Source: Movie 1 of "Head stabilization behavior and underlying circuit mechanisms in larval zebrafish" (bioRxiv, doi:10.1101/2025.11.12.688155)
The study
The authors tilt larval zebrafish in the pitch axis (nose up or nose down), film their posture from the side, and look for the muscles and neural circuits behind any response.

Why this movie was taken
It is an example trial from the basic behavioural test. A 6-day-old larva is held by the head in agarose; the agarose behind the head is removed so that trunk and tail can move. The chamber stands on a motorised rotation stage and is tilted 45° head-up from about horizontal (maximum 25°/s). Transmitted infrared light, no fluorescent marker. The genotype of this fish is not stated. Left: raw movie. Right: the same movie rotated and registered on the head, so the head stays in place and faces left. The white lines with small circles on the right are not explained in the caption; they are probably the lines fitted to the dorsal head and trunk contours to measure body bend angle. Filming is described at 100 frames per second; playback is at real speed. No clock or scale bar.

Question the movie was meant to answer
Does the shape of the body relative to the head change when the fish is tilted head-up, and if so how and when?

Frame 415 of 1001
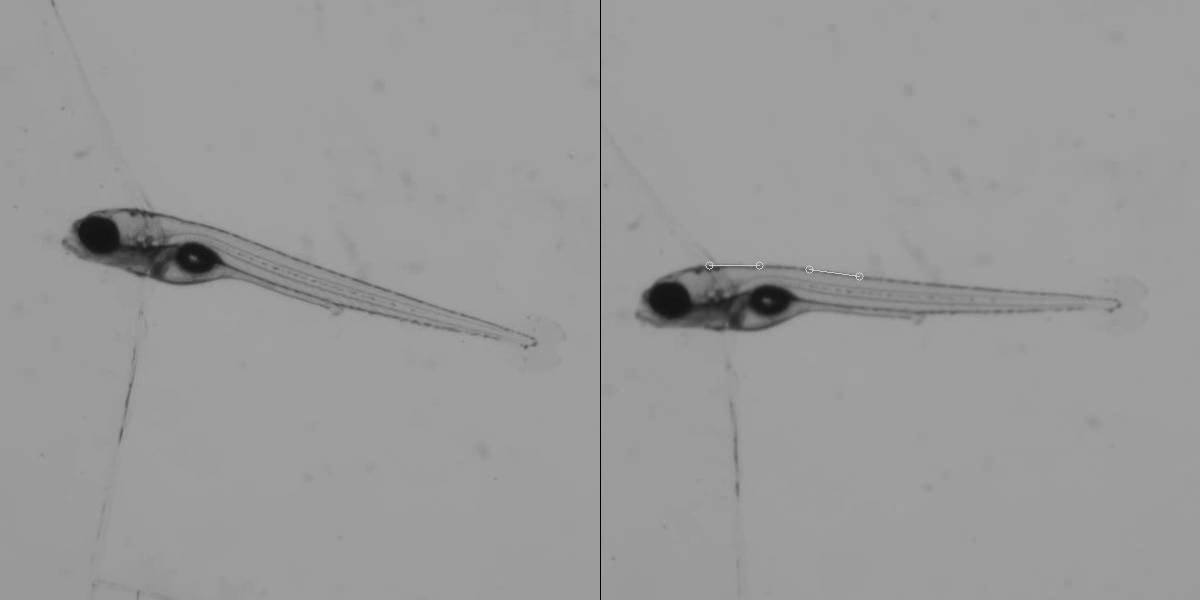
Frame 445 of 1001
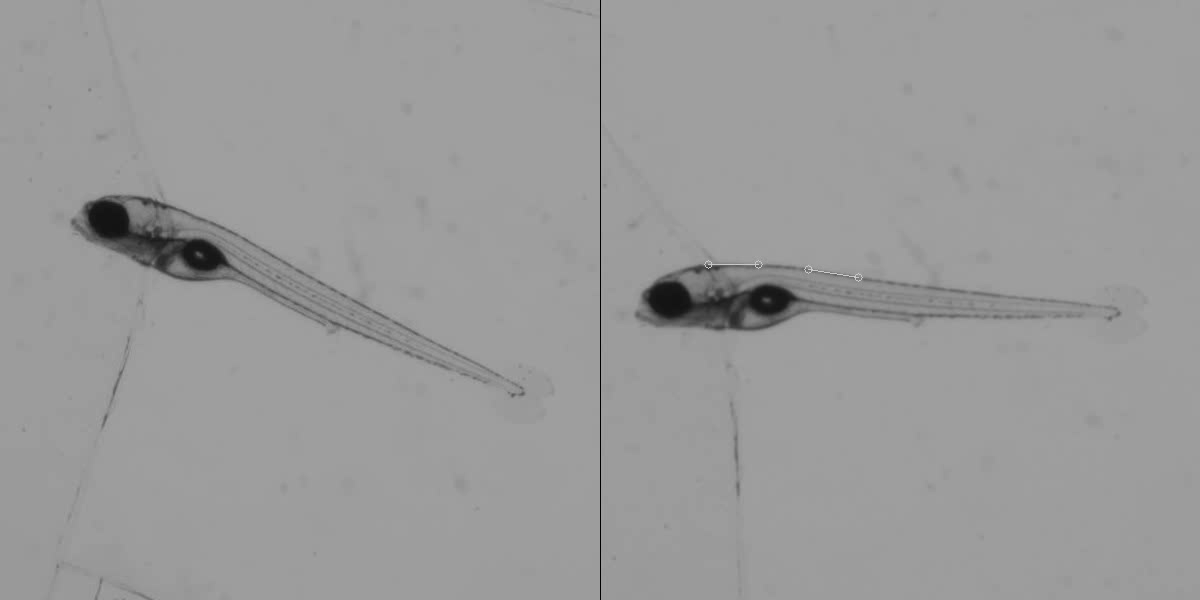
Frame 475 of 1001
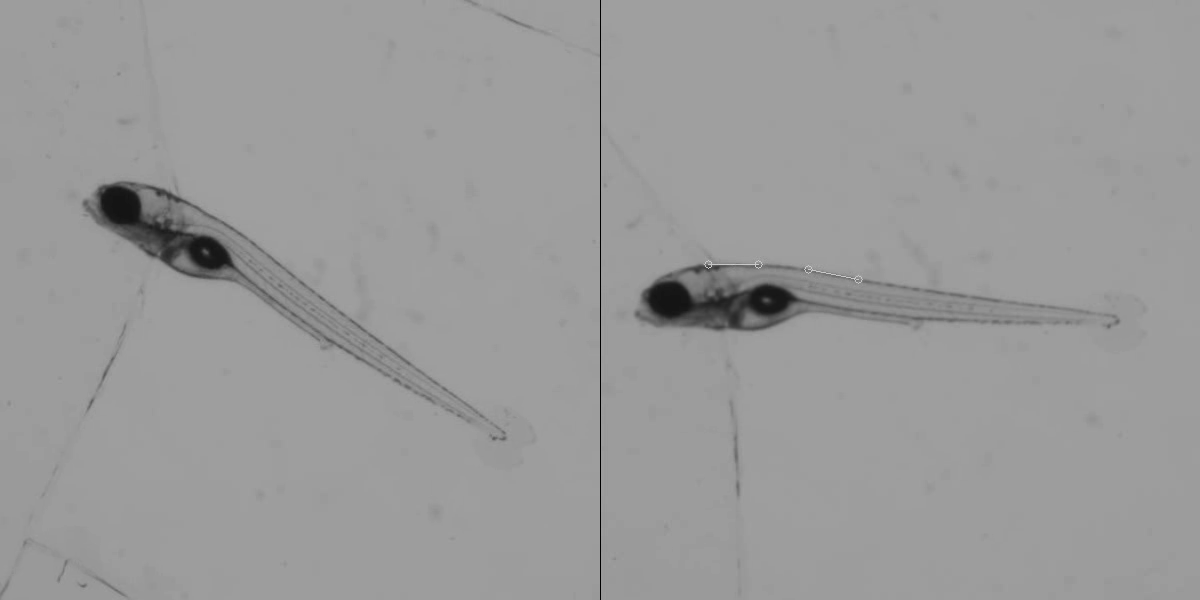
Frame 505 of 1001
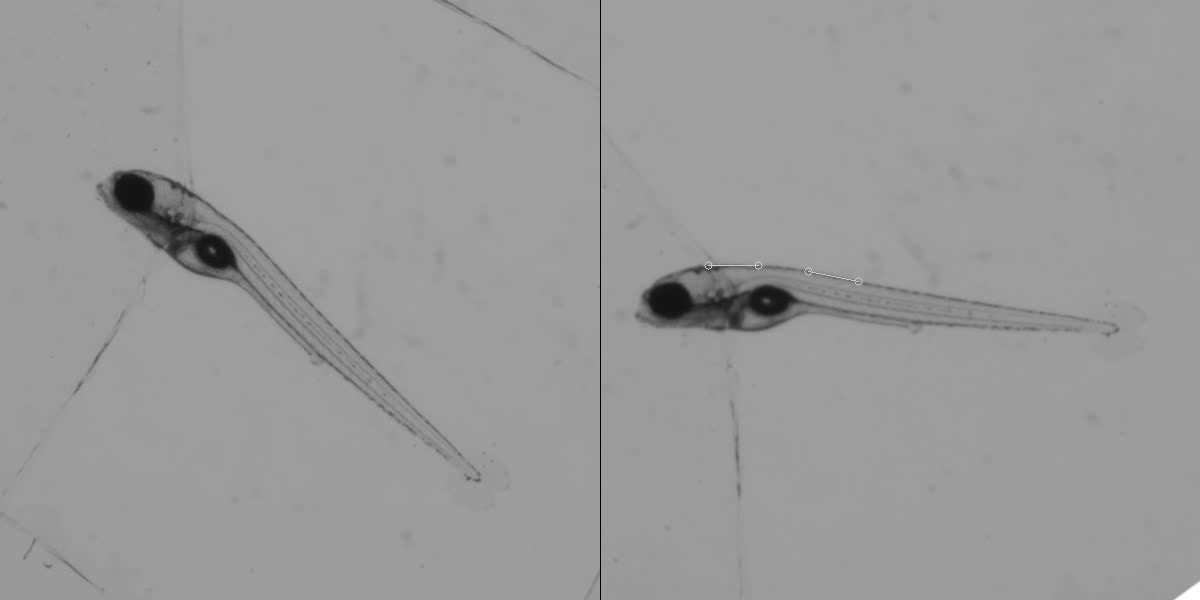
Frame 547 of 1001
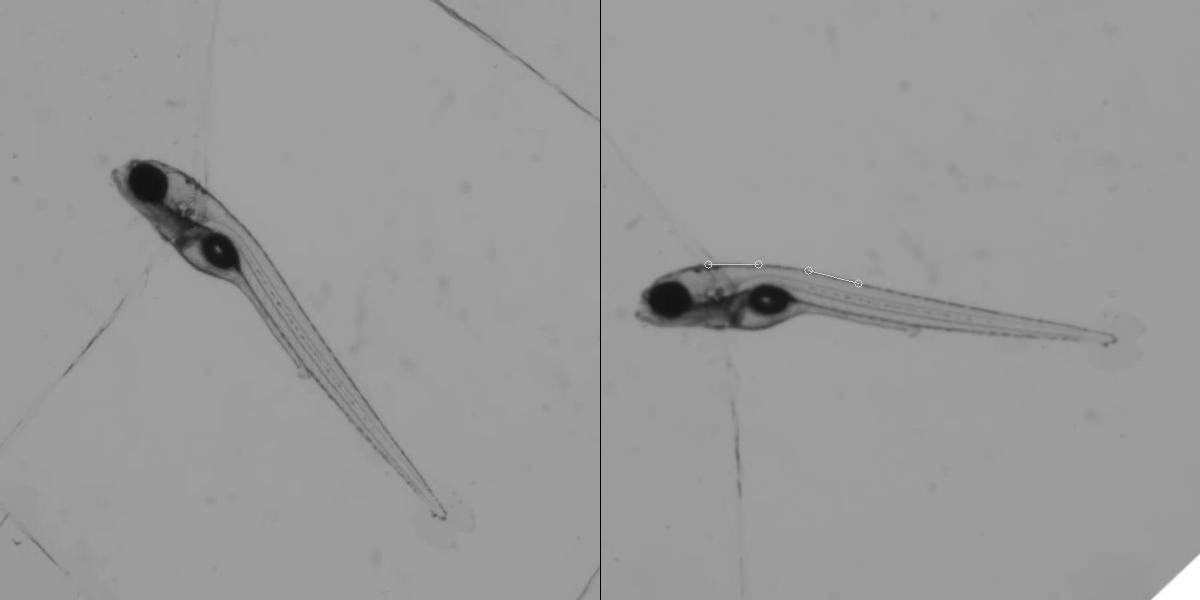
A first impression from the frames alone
Head-up tilt evokes a smooth, sustained ventral bend without swimming. Seen: before the tilt the anterior trunk slopes about 7° from the head line. It bends toward the belly from about frame 395-400, reaches about 14° with the tail tip moved about 10% of body length, and is still mostly present about 4 s after the stage stops. No tail beats appear. Established: larvae correct pitch largely through swimming and fins, and a vestibular body bend is known for roll. Inference: this is a pitch counterpart, a tonic reflex that separates lift from weight and would bring a free fish's nose down. Drag opposes the bend at onset and no recoil follows the stop, so moving water is unlikely; weight and buoyancy are not fully excluded.

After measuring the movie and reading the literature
Nose-up tilt makes baby zebrafish bend belly-ward
When a young zebrafish held by its head is tipped nose-up, it smoothly bends its body toward the belly and holds the bend without visible swimming; this is real, but it is the main result the source paper already reports and explains.

What these movies cannot test comes first: none shows a lesioned, paralysed or otolith-deficient fish, and none repeats the head-up tilt. Cause therefore rests on the paper's experiments.

The observation holds in 1 of 1 head-up movie. The head turns from level to 45° between about frames 321 and 590. The trunk behind the swim bladder flexes ventrally from frame 392-396, when the head is 7-8° up. Trunk slope changes by 8.3° and the tail tip shifts 45 px, 9.3% of the dark body extent, against a resting scatter of half a pixel. It peaks near frame 720; 91% remains about 4 s after the stage stops, with no detectable tail beat. The onset is better described as a lag of roughly a third of a second behind the stage than as a 10° threshold. Small measurements go the other way, a slow ventral drift before the tilt and a 0.3° shift of the registered head, but they are far too small to explain it.

The other two movies agree with an active reflex, each as one trial. Nose-down tilt bends the body dorsally. Weight or buoyancy across a level tail weakens in either tilt direction, so it should not reverse the bend. Drag would push the tail dorsally in the head-up turn. Light on the nMLF bends a level fish ventrally with its eye still.

The source paper reports this as its central finding and cites this movie. Fig. 2 shows five trials and 27 fish. Ventral flexion falls after PHM ablation (9 fish), TAN ablation (8 fish) and nMLF axon transection (9 fish), and PHM calcium rises head-up. The tests are not perfectly clean: some flexion survives PHM ablation, one TAN-ablated and one transected fish reach about 4°, and control light gives 1-2°.

The first reader is right about a tonic pitch counterpart of the roll bend in PMC10006170, but not supported on function. In roll the bend rights the fish; for pitch the authors argue it mainly turns the head back toward horizontal. A righting torque in pitch is untested.

All 14 figures were opened. What remains is a possible difference in lag between ventral and dorsal flexion, from one trial each; a matching difference in relaxation is contradicted by Figs S3 and S4. Nothing here goes beyond the paper.

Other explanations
1. Passive weight or buoyancy of the tail as main cause: about 3%. My argument, not a measurement: force across the body goes roughly as cos(pitch), so tilting either way from level should change the bend with the SAME sign; the two movies show opposite signs (1 of 1 each). Most nMLF-transected fish, with the same mechanics, bend only about 0.3-1.6° (8 of 9; one near 4°), which limits a passive part but does not make it zero. 2. Water drag or inertia: about 1%. Drag pushes the tail dorsally in head-up rotation; the bend is ventral, lags the stage and does not rebound. 3. Registration or line-fitting artefact: below 1%; raw half shows it, head axis moves about 0.3°. 4. Slow drift: same direction as the bend, but about 1 px over the tilt versus 45 px. 5. Head slipping in agarose: raw head axis ends at 45.4°, as commanded. 6. Active bend whose main function is body righting by lift-weight separation: about 10%; shown for roll, the authors argue otherwise for pitch, untested in a free-fish torque test.

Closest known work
Source preprint 10.1101/2025.11.12.688155 (opened): same finding, same movie, fuller explanation; nothing in the observation is left as new. Nearest earlier paper: PMC10006170 (opened by keyword passages), roll-tilt body bend without swimming through TAN-nMLF-PHM. Same: bend near the swim bladder, same nuclei and muscle. Differs: lateral bend to roll, and there it rights the fish by misaligning gravity and buoyancy. Relative to it, the pitch axis and ventral direction are new, but the source preprint itself supplies them. PMC5606998 (not opened, abstract opening): optical trapping of otoliths drives vestibular behaviours; artificial stimulus. PMC6783269 (not opened, abstract opening): fin-body coordination in upward swims; locomotor. Searches in checks returned no earlier report of pitch-evoked ventral flexion.

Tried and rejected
Automatic trackers on Movie 3 failed on the tail: one locked on a wrong feature and gave the wrong sign; a second failed on the tail throughout and lost the papilla after light-off. Only the light-on papilla shift and fixed eye are used; recovery is read from frames and Fig. 7F. The eye-bladder angle flicker in Movie 1 comes from the eye centroid jumping 10 px between two segmentations. The contour window over the white line is noisy; line-free windows carry the numbers. An opposite, drag-like deflection at onset was looked for and not found: the tip moved 0.64 px ventrally, in line with drift. A pure angle threshold for onset was tested and fits worse than a delay in both movies, only marginally for the trunk in Movie 2. A systematic difference in relaxation between directions was dropped after Figs S3 and S4.

